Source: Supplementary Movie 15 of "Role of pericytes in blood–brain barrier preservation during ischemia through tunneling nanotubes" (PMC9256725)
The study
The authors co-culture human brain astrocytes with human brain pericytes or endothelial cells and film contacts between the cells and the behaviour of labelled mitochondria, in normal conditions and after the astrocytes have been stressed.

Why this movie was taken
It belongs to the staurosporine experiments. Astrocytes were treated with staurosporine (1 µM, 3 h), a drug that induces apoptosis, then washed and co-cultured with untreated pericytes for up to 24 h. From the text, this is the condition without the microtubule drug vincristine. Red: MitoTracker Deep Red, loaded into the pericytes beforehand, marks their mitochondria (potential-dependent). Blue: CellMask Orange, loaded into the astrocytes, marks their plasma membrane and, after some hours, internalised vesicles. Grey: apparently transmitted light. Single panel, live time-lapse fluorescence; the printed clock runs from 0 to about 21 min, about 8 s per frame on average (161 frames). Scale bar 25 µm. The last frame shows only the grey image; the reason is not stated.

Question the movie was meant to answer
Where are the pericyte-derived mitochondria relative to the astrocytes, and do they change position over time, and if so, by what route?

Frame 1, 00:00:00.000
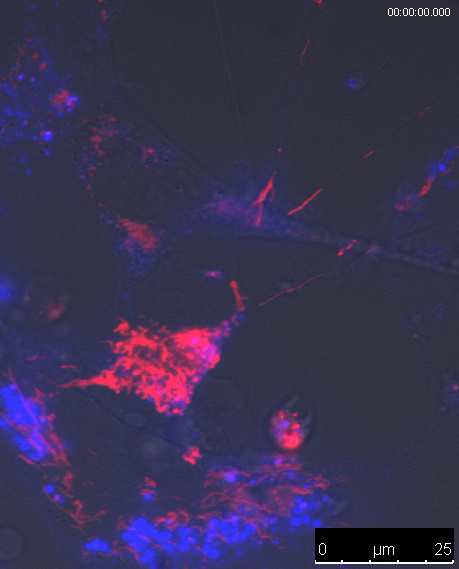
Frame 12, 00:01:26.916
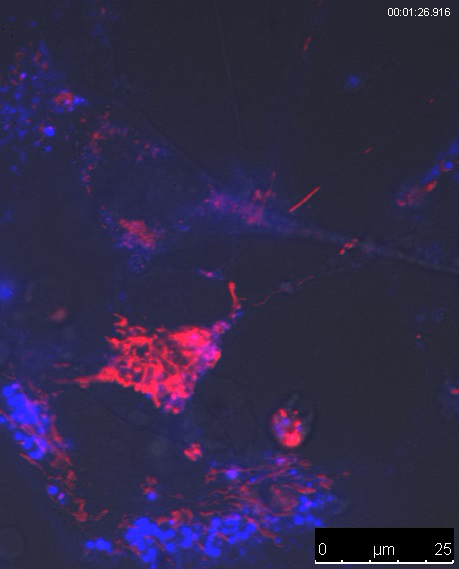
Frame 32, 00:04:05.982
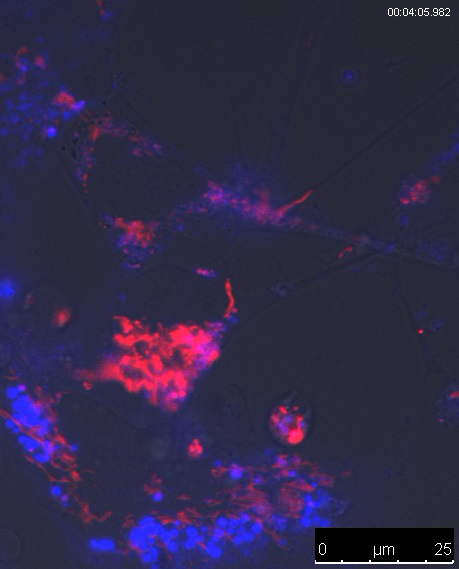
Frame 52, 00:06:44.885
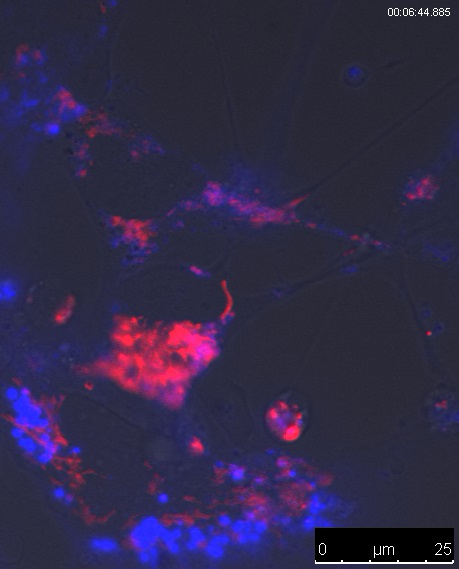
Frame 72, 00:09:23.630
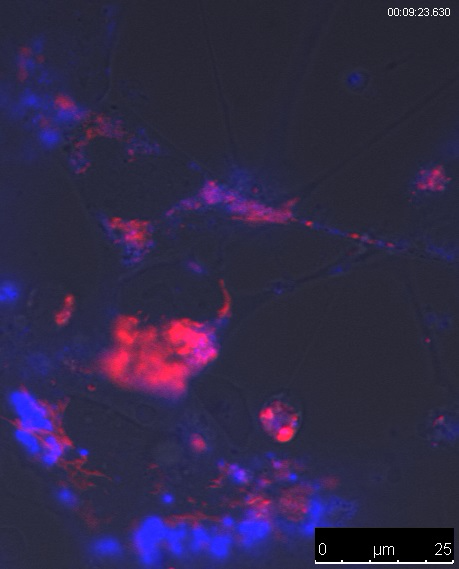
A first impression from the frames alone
An isolated mitochondrial cluster rounds up, then dims as CellMask signal surrounds it. Seen: the cluster begins lobed and almost purely MitoTracker-positive. It is compact by about frames 28-33, moves a few micrometres toward the central cell, and from about frame 65 dims inside a patch of CellMask haze until it is hardly visible by frames 133-142. Inference: a cell fragment may be engulfed and lose membrane potential or be degraded in a CellMask-bearing cell, which would be uptake without a tube. Defocus, bleaching and a CellMask-positive cell edge coming into focus could give the same sequence. The notes follow the larger body nearby but not this one.

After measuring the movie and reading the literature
A mitochondrial cluster rounds up and fades
One small clump of stained mitochondria becomes rounder and then loses its dye signal, more than blurring alone would cause, but many other red regions in the same field fade as strongly and nothing shows that an astrocyte swallowed it.

What cannot be tested comes first: there is no z-stack, no bleaching or membrane-potential calibration and no lysosomal marker. Everything concerns one cluster in one recording; movie 14 is the same field uncropped.

The cluster's early change is real. Within about four minutes its outline solidity rises from 0.78 to 0.91 and its area does not grow, whereas blurring the first frames rounds it less and enlarges it. Filamentous mitochondria nearby also fragment.

It then fades, from saturated at frame 51 to nearly invisible by about 140. I first suspected defocus, because imaging is widefield and the focal plane plainly shifts. A simulation says otherwise: blurring the cluster to the observed brightness should widen it to 3-4 um, but it stays at 2 um. Another object, which widens from 1.4 to 4.2 um, shows the measurement can detect defocus. So the cluster lost dye signal. Its loss exceeds the field average (0.33 of its early red against 0.83 at frame 97). Yet 37 of 248 red regions lost as much by frame 113, falling to 10 of 248 by frame 141, and some other narrow blobs also fade without widening. This favours shared bleaching or depolarisation, with this cluster at the strong end. Which of these, and whether illumination or stress caused it, is inference; red mitochondrial dyes are known to cause light-induced shape change in fibroblasts (PMC11853634).

The CellMask half is weak. A cloud already touches the cluster at the start, with no closing cup or rim. Local CellMask rises by 18%, and 43 of 248 red tiles, including 14 of 82 strongly fading ones, rise as much. That rise is above typical and is noted against my reading. The authors' astrocyte outline in Fig. 7A1 runs along the cluster at 0 min and encloses it at 5 min. The cluster was thus at or in the astrocyte's territory from the start, although an advancing edge is also possible. Overlap in projection is not internalisation.

The paper shows the cluster but does not discuss it; Supplementary Figs 4 and 5 do not bear on it. No like event was noticed in four independent movies, sampled only. Astrocytic uptake and degradation of debris or mitochondria is established with proper markers.

Verdict: compaction and dye loss are real in this one cluster. Engulfment is not supported, though not excluded; imaging-related dye loss with a focus shift is the likelier account (about 65%). A z-stack and a pH-sensitive matrix reporter would decide.

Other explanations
1. Engulfment by the astrocyte during the movie, then loss of potential or degradation: about 8%. For: compaction, narrow fading, modest CellMask rise, outline edge lying farther out at 5 min. Against: CellMask already at the cluster at frame 1, no cup or rim, rise matched by 14 of 82 strongly fading tiles, fading shared.
2. Depolarisation of a dying pericyte fragment, not taken up and not caused by imaging: about 20%. For: compaction, loss beyond field average, constant width. Against: no potential calibration; other narrow blobs fade too.
3. Defocus alone: about 2%. Against: simulation predicts 3-4 um width at the observed amplitudes, observed 2 um; one object at (203,876) in movie 14 does show the defocus signature, 1.4 to 4.2 um as it fades, so the measure detects it.
The remaining 5% covers causes not considered.

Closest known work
PMC11853634 (opened in passages), nearest for the part that is real: light-induced mitochondrial shape change with red dyes, within about 20 s in widefield. Differs: fibroblast pearl-necklace form, not a compacting, fading cluster.
PMC9592609 (opened in passages), nearest for the proposed uptake: astrocytes engulf and degrade microglial debris. Differs: 24-72 h pHrodo assay with markers; not pericyte mitochondria.
PMC12599881 (opened in passages): axonal mitochondria degraded by astrocytes in Xenopus optic nerve, with mitophagy markers and electron microscopy.
PMC3312890 (search result only): cultured astrocytes engulf whole dead cells.
PMC13578765 (search result only): damaged glioblastoma mitochondria activate mitophagy in astrocytes.
PMC9256725, the source (opened): nanotube or direct-contact transfer.
Left as new: only this single cluster's time course, without a tested cause.

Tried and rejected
Defocus as the main cause of dimming, leaned on in the first draft, was tested by simulation and rejected as sole cause. Phase-correlation drift gave errors near 1; patch tracking was non-rigid and mostly weak. The first tracker jumped to neighbouring mitochondria and was replaced. Normalising to the rounded body leaves a cluster loss (0.33 against 0.67 at frame 97; 0.10 against 0.49 at 121), but that body stays in focus, so it is not a defocus control. Gaussian tracks of other blobs often failed or swapped targets, so no rate is quoted from them. The simulation blurs a saturated cluster (frame 50) with Gaussian and disc kernels, not the microscope's measured spread function.

